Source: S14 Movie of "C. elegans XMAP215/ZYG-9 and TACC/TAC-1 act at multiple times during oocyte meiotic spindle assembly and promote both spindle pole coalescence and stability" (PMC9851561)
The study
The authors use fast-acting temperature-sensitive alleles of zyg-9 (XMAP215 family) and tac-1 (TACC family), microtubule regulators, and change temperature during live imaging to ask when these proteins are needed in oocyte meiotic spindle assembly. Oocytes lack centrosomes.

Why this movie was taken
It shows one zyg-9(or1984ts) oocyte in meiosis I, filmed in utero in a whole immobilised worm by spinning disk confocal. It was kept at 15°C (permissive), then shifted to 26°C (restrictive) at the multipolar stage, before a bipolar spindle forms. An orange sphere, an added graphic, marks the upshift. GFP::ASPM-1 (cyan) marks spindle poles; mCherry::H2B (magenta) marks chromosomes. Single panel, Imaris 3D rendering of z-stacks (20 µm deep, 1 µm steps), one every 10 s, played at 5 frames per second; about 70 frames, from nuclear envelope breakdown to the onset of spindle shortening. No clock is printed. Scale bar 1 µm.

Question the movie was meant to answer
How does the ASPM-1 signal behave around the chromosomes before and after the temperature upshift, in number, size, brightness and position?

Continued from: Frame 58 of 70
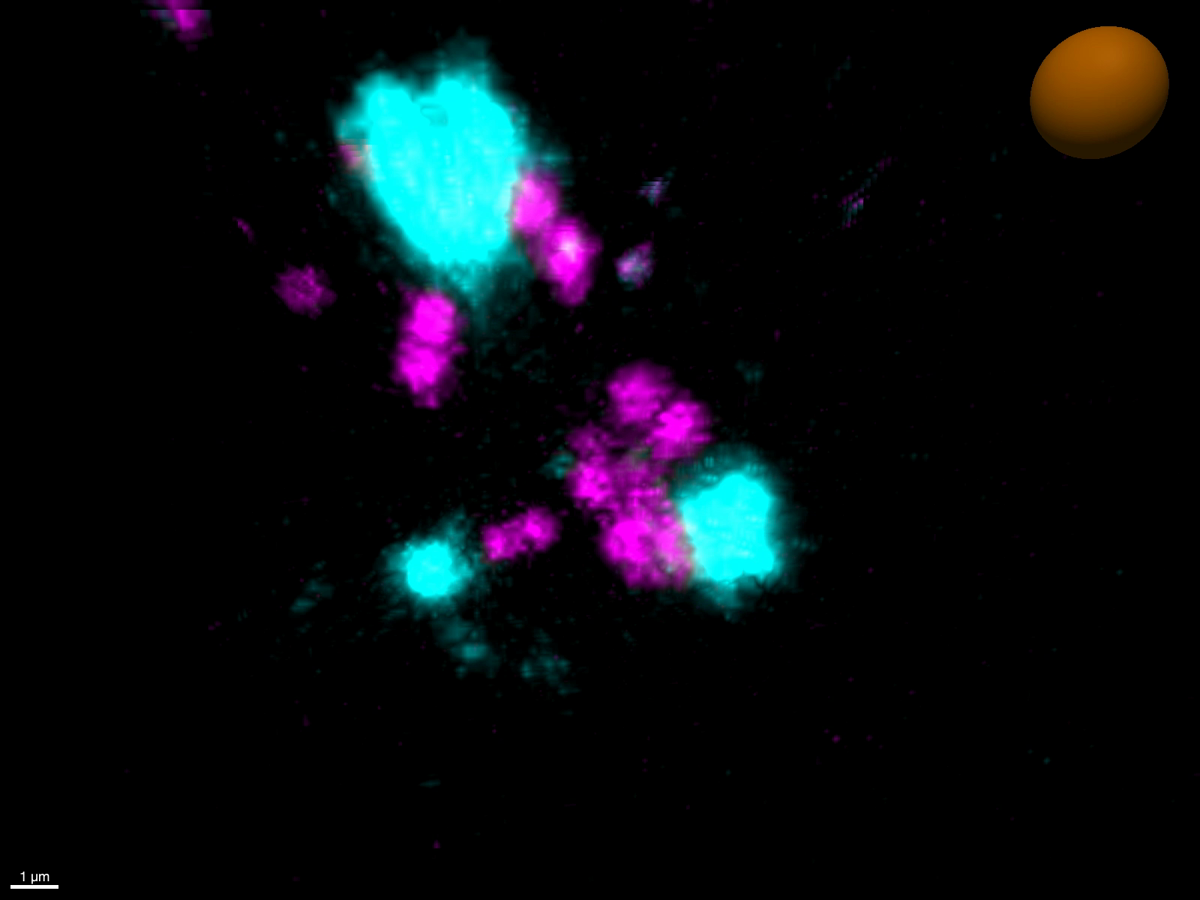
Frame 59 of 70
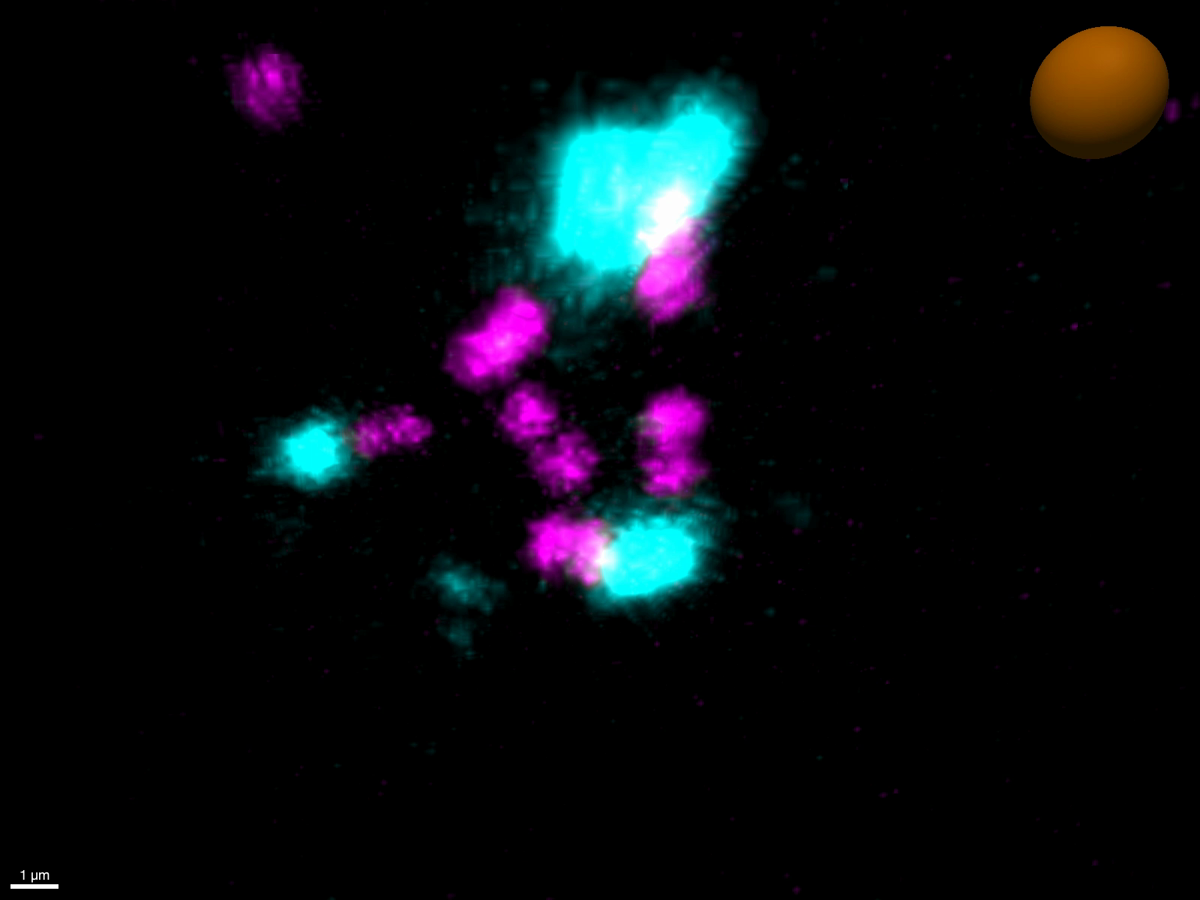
The oocyte remains tripolar 270 s after the upshift, and the whole pole-bivalent assembly turns together. The pole triangle rotates roughly 25-50° with the bivalents following, as expected if microtubules couple them; movement of the oocyte may supply the rotation, since the sperm nuclei shift too. Pole spacings even out to about 7-9 µm, with no pair converging.

The group beside the third pole opens into three separate bivalents, making all six countable. One touches that pole end-on, two others point toward it, one points end-on at the lower pole, and the upper pole's two keep their places near it. Bivalents therefore probably follow local pole connections, with no shared axis to align on.

The upper ASPM-1 mass remains about 3-4 µm across, with a lobe projecting outward, so its enlargement was probably not just a one-frame smear, as I had allowed. Minus ends stay clustered unequally, with this pole about eight times the lower one's area.

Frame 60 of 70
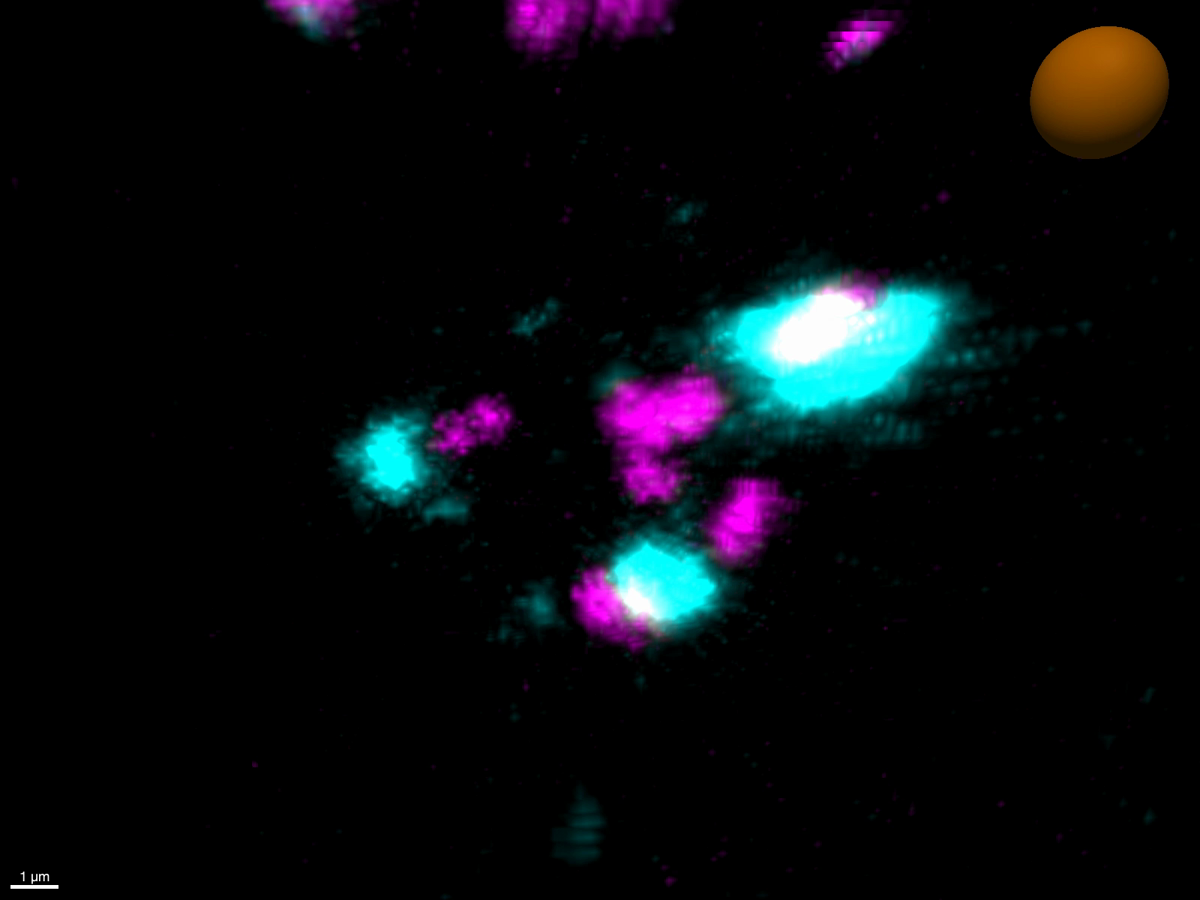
The oocyte remains tripolar 280 s after the upshift, but its pole triangle flattens as the upper pole swings several micrometres around the third pole. The upper and lower poles separate from about 9 to 9.5 µm, while each comes to about 6 µm from the third. Returning sperm nuclei and jagged slice edges show that the oocyte moved during this stack, so this is not yet evidence that two poles are fusing.

The upper pole's bivalent moves with it and now overlaps its ASPM-1 core almost completely, either drawn into the pole or seen in front of or behind it. The pole itself is drawn out to nearly 5 µm, with motion smear possible. The bivalent that had been near it no longer stays alongside, instead crowding against a central neighbour. Links to the poles therefore probably differ in strength, and some may be changing. The lower and third poles keep compact cores and adjacent bivalents; faint ASPM-1 patches beside them remain unmerged.

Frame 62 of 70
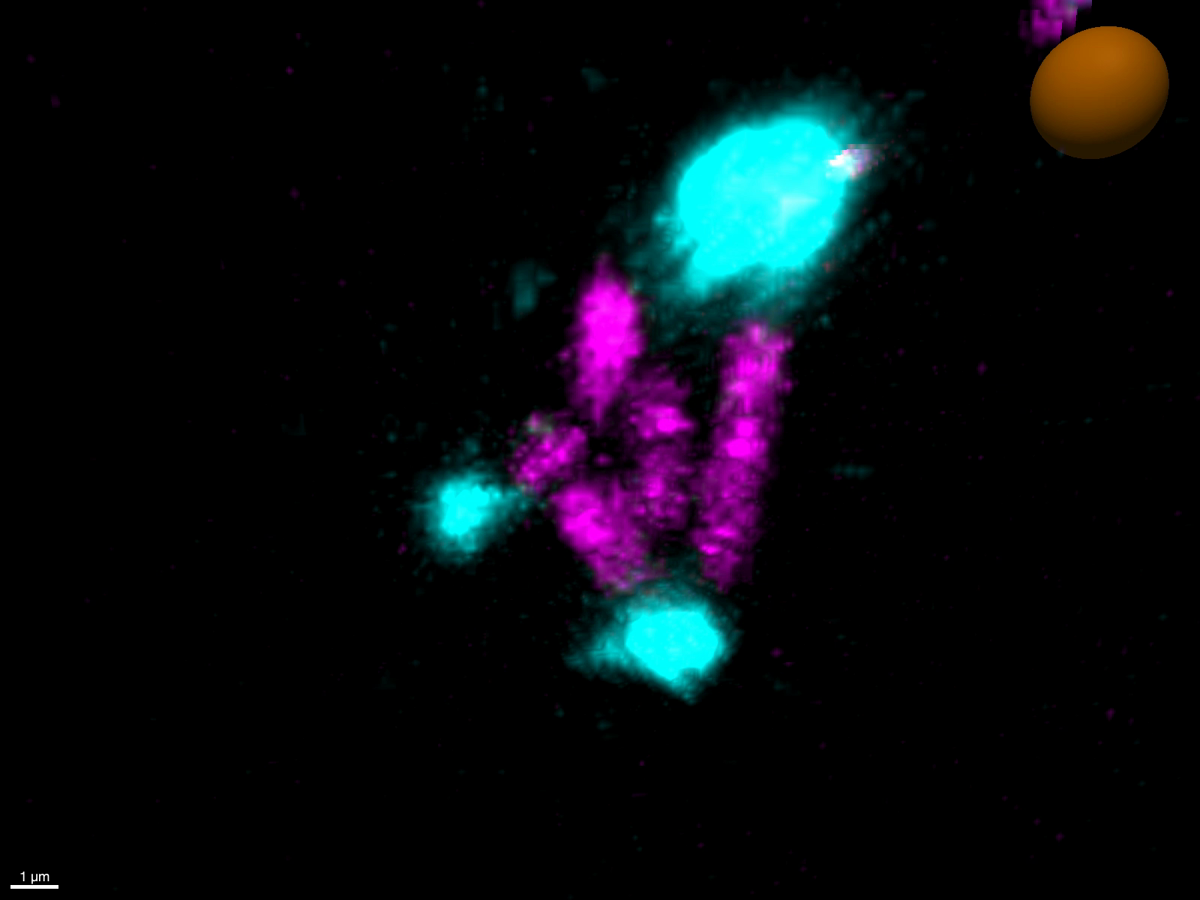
The oocyte shifts from a flattened triangle toward a lopsided arrangement, with one dominant pole facing two smaller poles that are still separate. By 300 s after the upshift, the upper-to-third spacing has risen stepwise from about 6 to 9.5 µm, while the lower and third poles have drawn from about 6 to 5 µm apart. The bivalents now lie between the two sides, with several pointing roughly toward the upper pole. That could be an approach to bipolarity, through outward sliding or pairing of the smaller poles, but movement of the oocyte may also have turned the assembly.

The upper ASPM-1 mass rounds up to about 3.5 µm across its short axis and fans toward the chromosomes. The bivalent overlapping it emerges from its inner edge and then clears it, so it was more likely in front or behind than drawn into the pole. Now it probably forms an end-to-end column about 5.5 µm long with the third pole's neighbour; the smeared H2B suggests motion exaggerates this length.

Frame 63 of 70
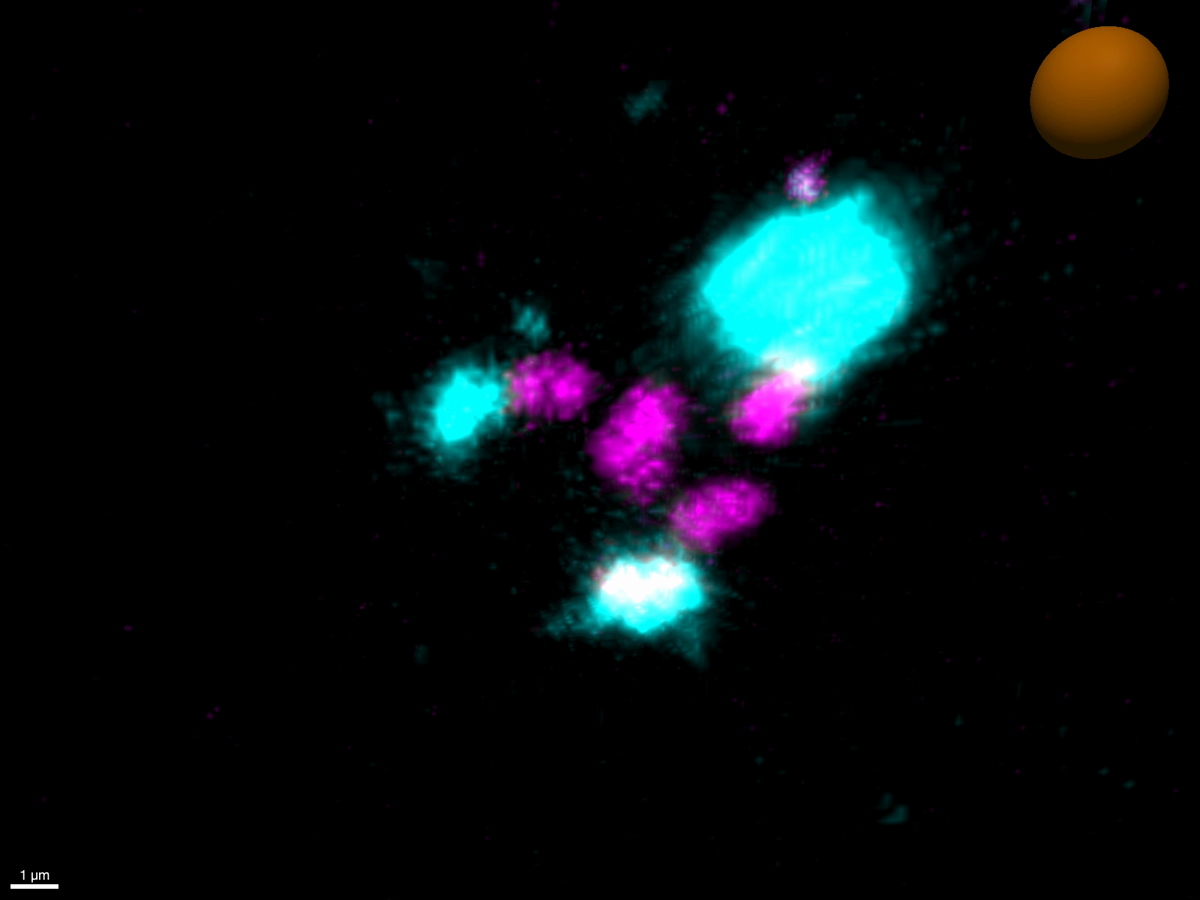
The oocyte remains tripolar 310 s after the upshift, and its lopsided arrangement does not resolve into two poles. The dominant upper pole draws in from about 9-9.5 to 7-7.5 µm from both smaller poles, but these stay 5-5.5 µm apart, weakening my suggestion that they were pairing.

The bivalents lose their shared orientation and separate around the poles. One contacts the upper pole's inner edge, one points end-on at the lower pole, and another overlaps the third pole's ASPM-1 core, though it may simply lie in front or behind. The end-to-end column I described at frame 62 is now two separate, compact bivalents, so it was probably largely motion smear.

The upper ASPM-1 mass is now more than 4 µm long and about six times the lower pole's area. Minus ends therefore remain clustered locally but very unequally, and the bivalents are probably still engaged by different poles rather than one shared axis.

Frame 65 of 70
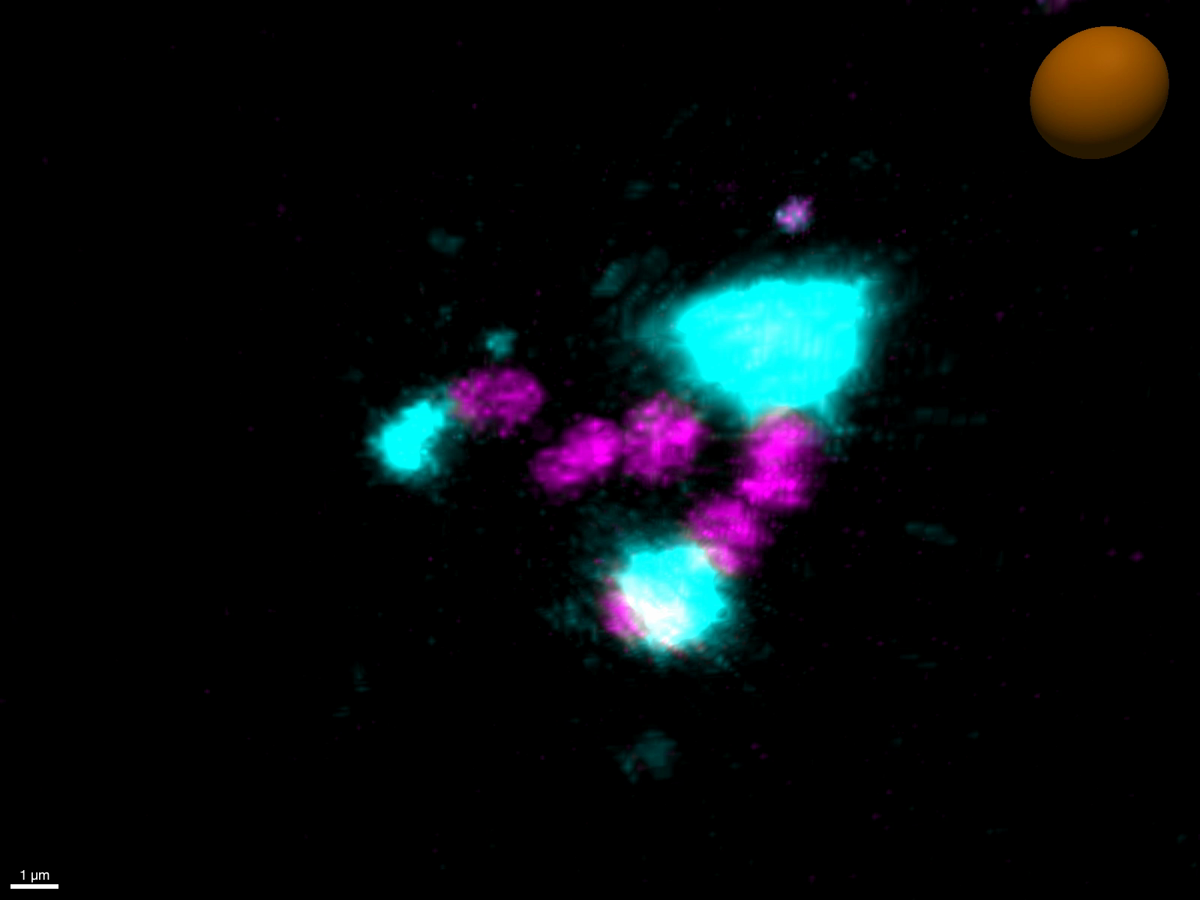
The oocyte remains tripolar 330 s after the upshift, and the third pole has moved nearer the dominant upper pole and away from the lower, smallest one. The upper-to-third spacing falls from about 7 to just under 6 µm, while the third-to-lower spacing widens from about 5.5 to just over 6 µm. That further weakens the idea that the two smaller poles were pairing, though shifts this size could still come from movement of the oocyte.

Two bivalents now bridge the closer poles almost end to end, one touching the upper pole and the other the third, so microtubules from both probably pull on this chain. The central chromosome mass opens into two bodies, bringing the count to six; they are probably two overlapping bivalents rather than separating homologs. The bivalent overlapping the third pole now shows at its outer edge, so it probably lies beside the core rather than inside it.

The upper ASPM-1 mass flattens into a wedge tapering toward its bivalent, and the third pole's core becomes rounder and slightly larger. Each cluster therefore still holds together without fusing with another.

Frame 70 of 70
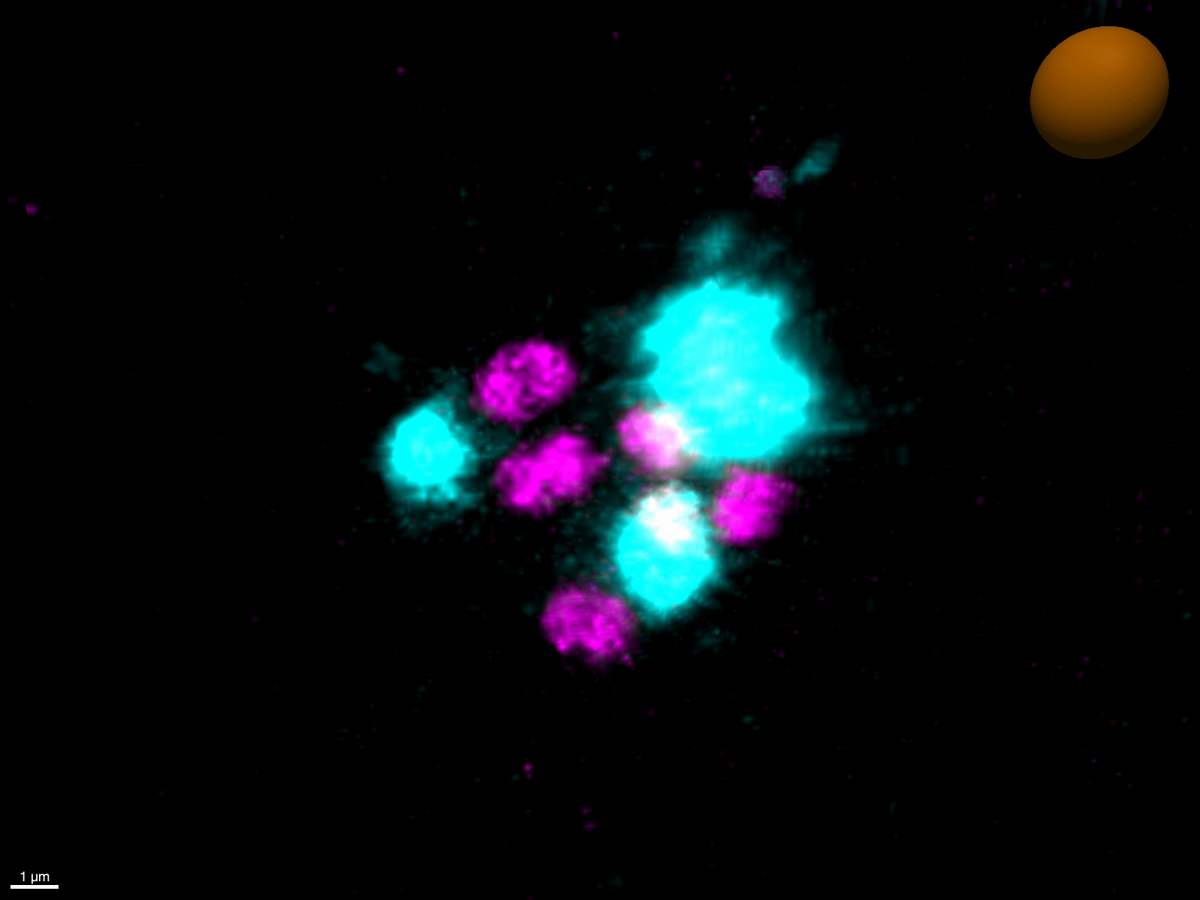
This oocyte draws its three poles inward without merging them, consistent with reaching the onset of spindle shortening while still tripolar, 380 s after the upshift. The upper and third poles close from about 5.7 to 4 µm, most of it in the last 30 s; upper-to-lower spacing falls from about 8 to 6.5 µm, and third-to-lower from 6.3 to 5.3 µm. All three fall together and the bivalents do not shrink, so movement in depth is an unlikely cause, though tilting of the spindle could contribute. Depolymerising or sliding microtubules could both pull the poles in.

The six bivalents form no common plate. One clears the third pole's outer edge, supporting a position beside its core, while the bivalent that linked it to the upper pole's chain now overlaps it.

ASPM-1 therefore kept accumulating in compact, very unequal foci after the upshift, but did not resolve into two poles. The study's control oocyte, also upshifted at the multipolar stage, ends with two poles flanking its bivalents, so warming alone does not force a third pole. ZYG-9 is probably still needed after the multipolar stage for coalescence into bipolarity, as its knockdown, which leaves pole foci unstable, would predict [PMC7328010].

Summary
This oocyte builds its meiosis I spindle without centrosomes, probably by motors and crosslinkers clustering microtubule minus ends, reported by GFP::ASPM-1, around six bivalents. At 15°C, ASPM-1 was almost undetectable at the start, formed a broken arc around the bivalents by 90 s, probably outlining the microtubule cage, and gathered into patches by 180-270 s. The bivalents drew together from a 10-11 µm spread to about 5 µm.

The upshift marker appears at 310 s (frame 32), when ASPM-1 lay in three domains. These stretched briefly, then rearranged into four (410 s) and three compact poles (440 s). The three poles persisted for about four minutes while bivalents engaged different poles and formed no common plate. From about 660 s all three poles drew inward, two of them to 4 µm apart by 690 s, 380 s after the upshift, but none merged.

Clustering within poles therefore continued after the upshift, while bipolarity failed. The study's control oocyte, upshifted at the same stage, ended with two poles. ZYG-9 is probably needed after the multipolar stage to resolve poles into two, and not to focus a pole, as also found when it is removed from single-pole spindles [PMC9757581].

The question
Before the upshift, ASPM-1 goes from faint specks (frame 1) to a peripheral arc (10), a ragged patch (19), and a few shifting, mostly dim domains around the chromosomes (28-31). It was already brightening before the shift. After it, ASPM-1 becomes brighter and more compact: four domains (42), then three poles (45-70), with small transient extra foci. The upper pole's area grows from about 3 µm² (45) to 6 (50) and 12-13 (58-70), the third pole stays near 4-5 µm², and the smallest near 2-3 µm². The poles surround the bivalents and end close against them.

The movie answers the descriptive question clearly for number and relative size, and partly for brightness (bright cores are saturated from about frame 42) and position (the oocyte moves, probably while being ovulated past sperm). One mutant and one control oocyte cannot establish cause.

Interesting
1. *Pole dominance switches.* The largest ASPM-1 mass at frame 42 is matched by the upper pole at frames 47-50 and far exceeded from frame 58, when the upper pole is more than twice its area. Unequal poles alone are not a mutant trait: the control has one dominant pole for minutes, but its two poles end nearly equal. Poles may compete for minus ends, or new microtubules may form unequally. The size difference is clear; the mechanism is a guess. Photoconverting ASPM-1 in one pole would show whether material exchanges between poles.

2. *Bivalents align to individual poles.* Several point end-on at a single pole (frames 50, 59), suggesting local attachment without a shared axis. Small spindle-like structures around single bivalents or groups were reported after ZYG-9 knockdown [PMC7328010]. I am moderately sure, as movement and projection affect orientation. Labelled tubulin and kinetochores, or electron tomography, would reveal the connections.

3. *Poles draw inward while still tripolar.* Between frames 65 and 70 all three pole spacings fall, though bivalents do not shrink. Shortening may follow a cell-cycle clock rather than wait for bipolarity. I am moderately sure it is real, less sure it is normal shortening. Filming through anaphase with a separase or securin reporter, and blocking APC/C, would test this.

